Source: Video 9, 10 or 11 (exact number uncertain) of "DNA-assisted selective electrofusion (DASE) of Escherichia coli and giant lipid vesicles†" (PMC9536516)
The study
The authors make giant spheroplasts from E. coli HST08 (outer membrane and cell wall stripped, then grown in penicillin G) and mix them with synthetic DOPC giant vesicles. They test ways of bringing the two together before an electric pulse meant to trigger membrane fusion.

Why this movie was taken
It is an example of the Zipper DNA condition. Spheroplasts and vesicles carry complementary cholesterol-anchored DNA Zippers and were mixed for 2 hours; no AC field is used. One DC pulse (50 µs, 600 V/mm) is given; in the paper's matching figure it is at about t = 0 s. Red: FM4-64, spheroplast cytoplasmic membrane. Blue: SYTO41, spheroplast nucleoid. Green: TopFluor cholesterol, vesicle membrane. Single-panel spinning disk confocal view, apparently the 100× objective. The clock runs from 0.00 to 6.12 s over 19 frames, about 0.34 s apart. Scale bar 5 µm.

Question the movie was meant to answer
What happens to the membranes and nucleoids of neighbouring spheroplasts and vesicles around and after the pulse?

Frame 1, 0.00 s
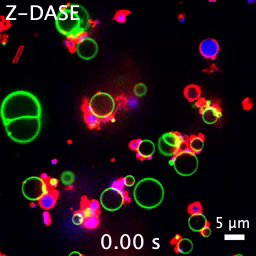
Giant spheroplasts of E. coli sit against synthetic DOPC vesicles, held mainly by DNA. Each spheroplast lacks its outer membrane and wall, so only the cytoplasmic membrane (FM4-64) encloses its cytoplasm and SYTO41-stained nucleoid; penicillin blocked wall rebuilding while it grew. The vesicles are protein-free bilayers carrying TopFluor cholesterol. Complementary cholesterol-anchored strands zip together from their distal ends, pulling the two bilayers close against hydration and electrostatic repulsion. The 600 V/mm pulse should charge both membranes, most strongly at the poles facing the electrodes, and open pores; where pores meet across a contact, the bilayers could merge and the contents mix. Lysis is the competing outcome.

Docking is already extensive: small spheroplasts cluster on many vesicles, some bridging two, although a few vesicles and a large spheroplast filled with SYTO41 remain unattached. At least two cells are still rod-shaped, one free and almost without SYTO41, the other rich in SYTO41 and lying just below the lower-left spheroplast, so conversion was incomplete. FM4-64 and TopFluor overlap at contacts, which fits tight apposition but, below optical resolution, cannot prove fusion. Some vesicle rims also carry FM4-64 away from contacts, probably by dye exchange. Most vesicles are round and mostly free of SYTO41 inside, and nucleoids stay compact in many spheroplasts. Diffuse SYTO41 near the lower clusters may be out-of-focus or already released DNA. I see no clear pulse response yet.

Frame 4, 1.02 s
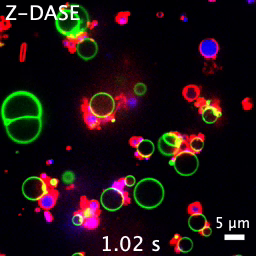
The docked clusters hold together while unattached bodies keep diffusing, so the system looks mechanically stable and shows no pulse response yet. Between the clusters, the free rod-shaped cell turns by about 20° and shifts about 1.5 µm in a second, and small spheroplasts and fragments wander in different directions. Thermal motion is enough to explain this at that size. Spheroplasts bound to vesicles move mostly with their partners, with slight jostling around one central vesicle. This fits multivalent Zipper links probably resisting detachment, although nonspecific adhesion would look similar.

Vesicles keep their shapes, TopFluor rims stay closed, and the nucleoids in the docked spheroplasts and the large free one stay confined by their membranes. No new SYTO41 appears inside vesicles. Electropores usually open within microseconds, so either the pulse has not yet arrived or its effects are too small to see here. The diffuse SYTO41 haze persists without spreading, so it is not evidence of fresh lysis.

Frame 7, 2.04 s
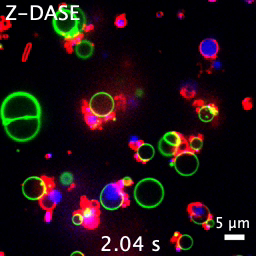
The pulse has probably now arrived: within about a third of a second just before 2.04 s, membranes across the field open together, and the outcomes split between fusion and lysis. At the lower right, a docked spheroplast and its vesicle become one rounded compartment, with FM4-64 along the upper contour, TopFluor along the lower and SYTO41 inside, the best sign yet of bilayer merger. In the lower central pair, the nucleoid enters the vesicle and expands, probably as molecular crowding falls. A trace of SYTO41 was already inside the rim at 1.70 s, so this opening began slightly earlier. Membrane remains outside, so a large shared pore explains it better than complete merger. SYTO41 also doubles in a small out-of-focus vesicle between these pairs.

Elsewhere, pores open outward: the lower-left spheroplast extrudes its nucleoid and leaves a hollow FM4-64 ring, and DNA plumes appear beside other spheroplasts. The large free spheroplast is hit too: its SYTO41 signal drops by about 15%, and a compact SYTO41 body without a membrane appears beside it, probably escaped DNA. The biggest vesicles stay closed.

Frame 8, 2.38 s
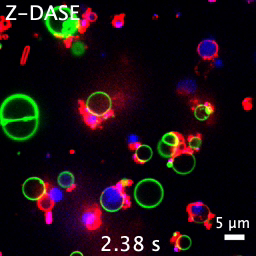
The pulse has opened the membranes, and now the released DNA relaxes and spreads, much more slowly than the opening itself. In the lower central pair, the nucleoid swells from about two-thirds of the vesicle to nearly all of its lumen, with SYTO41 bounded by the TopFluor rim. The vesicle also rounds up, so its membrane has probably stayed intact or resealed. FM4-64 membrane remains outside, which still favours a shared pore.

The small vesicle whose SYTO41 first rose at 2.04 s comes into focus, about 3.7 µm wide, with weak SYTO41 in its lumen and a spheroplast fragment attached, so it is probably another transfer. In the lower-right compartment, FM4-64 now traces more of the contour and TopFluor is faint, consistent with lateral lipid mixing; a small vesicle docked beside it loses nearly all its TopFluor. The lower vesicle of the right-hand cluster loses over a third of its TopFluor, an early sign of lipid exchange.

Lysis continues elsewhere: the lower-left nucleoid remains a rounded coil outside its empty membrane, a spheroplast at the upper right blurs into a diffuse SYTO41 cloud, partly perhaps through defocus, and the large free spheroplast has lost about 40% of its SYTO41. All TopFluor vanishes from the lowest central cluster, by rupture or because the now blurred cluster left focus.

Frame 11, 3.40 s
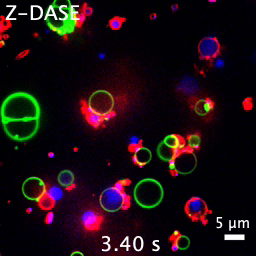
The merged membranes now mostly remix their lipids, while the burst of pore opening and DNA escape is largely over. In the lower-right fused compartment, FM4-64 spreads from part of the contour to almost the whole rim, and the body rounds up without shrinking. Its diameter of about 5.3 µm is close to the 5.6 µm expected if it took up both original membranes, which supports complete merger. Its nucleoid spread somewhat at fusion but still fills only part of the lumen.

Around the lower central nucleoid, the TopFluor rim dims to under half and gains FM4-64, yet SYTO41 stays inside. In the lower vesicle of the right-hand cluster, TopFluor also falls by half while rim FM4-64 doubles, but the lumen stays free of DNA; it has probably hemifused or opened only a small pore. A free vesicle nearby stays constant, which argues against bleaching. Other docked vesicles keep roughly 70 to 90% of their TopFluor, so contact alone does not ensure mixing.

The large free spheroplast has lost over half its SYTO41 behind a continuous FM4-64 rim and has swollen slightly, so it was permeabilised rather than spared. The expelled lower-left nucleoid barely swells further. A TopFluor vesicle beneath the large upper one shrinks to a filled cap and disappears after 3.06 s, most likely by leaving the focal plane.

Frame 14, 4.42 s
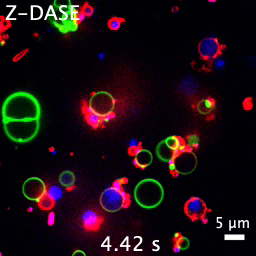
The system has nearly settled: no new merger or DNA escape is visible, and what remains is slow relaxation. In the lower central vesicle, SYTO41 still fills most of the lumen inside a closed, mixed FM4-64/TopFluor rim, denser toward the attached spheroplast membrane. Two seconds after entry, no DNA visibly escapes, so the membrane has probably resealed, though pores too small for a nucleoid could persist. The large free spheroplast shows the leakier outcome: its SYTO41 levels off about 60% below the start while its diameter has grown from about 4.7 to 5.3 µm. Swelling dilutes the contents by only about 30%, so stain or nucleic acid has probably also leaked.

The lower-right fused compartment keeps its FM4-64 contour and an off-centre nucleoid, probably because supercoiling, bound proteins and retained cytoplasm resist expansion. The expelled lower-left nucleoid also stays rounded beside its hollow membrane. That membrane's docked vesicle remains distinct but has lost about a fifth of its TopFluor since 2.04 s, and a TopFluor spot slid down its inner face to the contact by 4.08 s. The upper-right SYTO41 cloud fades, through dispersal or defocus. The dim vesicle in the right-hand cluster remains free of DNA.

FM4-64 puncta now sit on the free rim of the upper central vesicle, probably membrane fragments docking or sliding along it. The brief separation of SYTO41 from FM4-64 in a drifting small spheroplast comes and goes, so motion between channel exposures explains it better than lysis.

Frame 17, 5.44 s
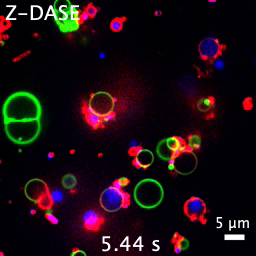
A delayed membrane merger now occurs about 3 s after the probable pulse. The emptied lower-left spheroplast and its docked vesicle are still distinct at 4.76 s. By 5.10 s they share a pear-shaped outer contour, with FM4-64 running from the spheroplast up the vesicle's side, and the vesicle has been drawn nearly 1 µm toward the spheroplast. Its TopFluor rim falls by about a third in that single step and by more than half by 5.44 s, as expected if lipids diffuse through a new connection and dilute each other. Zipper tethering probably kept the damaged bilayers close enough for a slow defect to mature, though a full pore and a hemifusion diaphragm cannot be told apart here.

A TopFluor spot stands free in the vesicle's lumen at 5.10 s. It is probably the same inclusion that slid along the inner face of the rim to the contact by 4.08 s and was then lost from view, so it need not have been shed by the merger. The nucleoid stays outside: this spheroplast lysed before it joined, so the vesicle gains membrane but no DNA. The lower central vesicle still retains its SYTO41-stained DNA.

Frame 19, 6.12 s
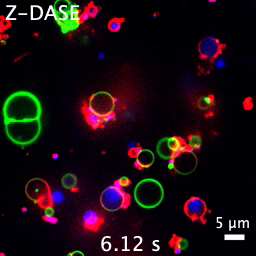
The late-merged lower-left pair has nearly finished mixing its lipids. FM4-64 in the vesicle rim has already levelled off, while TopFluor keeps dimming, so most of the exchange took about 1 s from 4.76 s. Lateral diffusion across a vesicle about 5.5 µm wide should take roughly this long to a few seconds, which fits. TopFluor falls by about 70% in that time, more than dilution into one smaller spheroplast should give; energy transfer to FM4-64 or extra folded membrane probably adds to it. Yet the body stays pear-shaped and FM4-64 membrane still divides the lobes, so a hemifusion diaphragm or a narrow, stalled neck now seems likelier than a wide pore, although passive FM4-64 exchange may add to the signal. The TopFluor spot inside the vesicle was lost after 5.10 s and is back, so it is probably a mobile internal membrane particle passing through focus. The expelled nucleoid remains a compact coil outside. A small TopFluor vesicle comes into focus between the emptied spheroplast and the rod-shaped cell below it.

Elsewhere little changes: the lower central vesicle still holds its DNA, the lower-right compartment keeps its off-centre nucleoid, the large free spheroplast stays dim in SYTO41, and the dim right-hand vesicle stays free of DNA. Lipid mixing and nucleoid transfer are therefore separate outcomes: a shared membrane does not guarantee delivered DNA.

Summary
Complementary DNA Zippers hold wall-less *E. coli* spheroplasts against DOPC vesicles, and the electric pulse then destabilises the bilayers. From 0.00 s to past 1.02 s the clusters are stable, and nucleoids (SYTO41) stay confined. A trace of DNA appears in the lower central vesicle at 1.70 s, and by 2.04 s membranes have opened across the field, probably just after the pulse.

Fates then differ. The lower-right pair becomes one compartment; its FM4-64 and TopFluor domains largely mix by 3.40 s, while its nucleoid fills only part of the lumen. The lower central vesicle receives a nucleoid that nearly fills it by 2.38 s and is still retained at 6.12 s; a small neighbouring vesicle gains weak SYTO41 from 2.04 s. The lower-left spheroplast expels its nucleoid by 2.04 s, yet its empty membrane joins the docked vesicle only at 5.10 s, and the rim is mixed by 6.12 s. One vesicle in the right-hand cluster exchanges lipids from 2.38 s without gaining DNA. The large undocked spheroplast keeps a closed rim but swells and loses about 60% of its SYTO41 signal. Several docked vesicles, and free ones, show no clear merger. Fusion, content transfer and lysis thus compete, even among docked partners.

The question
Partly answered. Neighbouring membranes can merge and mix lipids, but nucleoids follow different paths: kept in a fused compartment (lower right, 2.04 to 6.12 s), transferred into a vesicle (lower central, 1.70 to 6.12 s), or lost outside (lower left, from 2.04 s). The late lower-left merger (5.10 to 6.12 s) delivers membrane without DNA.

The movie does not mark the pulse, so its timing is inferred from the responses; companion movies of the study first respond at nearly the same clock time, which fits a pulse between 1.36 and 2.04 s. Nor can one focal plane separate a full pore from hemifusion, or defocus from dispersal. A companion movie labelled NSE (probably non-specific electrofusion, without Zippers) also shows DNA escape and merger, so Zippers seem not to be essential. Without a matched movie lacking the pulse, the pulse's share is not proved, and one field cannot give fusion rates.

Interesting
1. Delayed merger: the lower-left pair joins about 3 s after the probable pulse, after its vesicle had slowly lost about a fifth of its TopFluor. A stalled hemifusion state or a persistent defect may mature while Zippers hold the bilayers together. The timing is clear, the mechanism a guess. Test: time-stamp the pulse, add a soluble content dye and vary Zipper strength.

2. Unequal fates of DNA: the expelled lower-left nucleoid stays compact in open medium, the lower central one spreads through its vesicle, and the large free spheroplast loses SYTO41 signal without losing its rim. Loss of crowding alone does not explain this; DNA amount, bound proteins, local ions or stain loss may differ. I am fairly sure of the contrast, less of its cause. Test: label HU, measure DNA content, and vary Mg²⁺ and crowder.

3. Lipid mixing without DNA: in the lower right-hand vesicle TopFluor halves by 3.40 s while rim FM4-64 doubles, yet its lumen stays dark. It may be hemifused or have a pore too narrow for a nucleoid. Confidence in the exchange is good, because its size is steady and a free vesicle nearby does not dim; FM4-64 uptake and energy transfer could still exaggerate it. Test: express cytoplasmic GFP, use a non-exchanging membrane protein label, and bleach the rim to measure recovery.

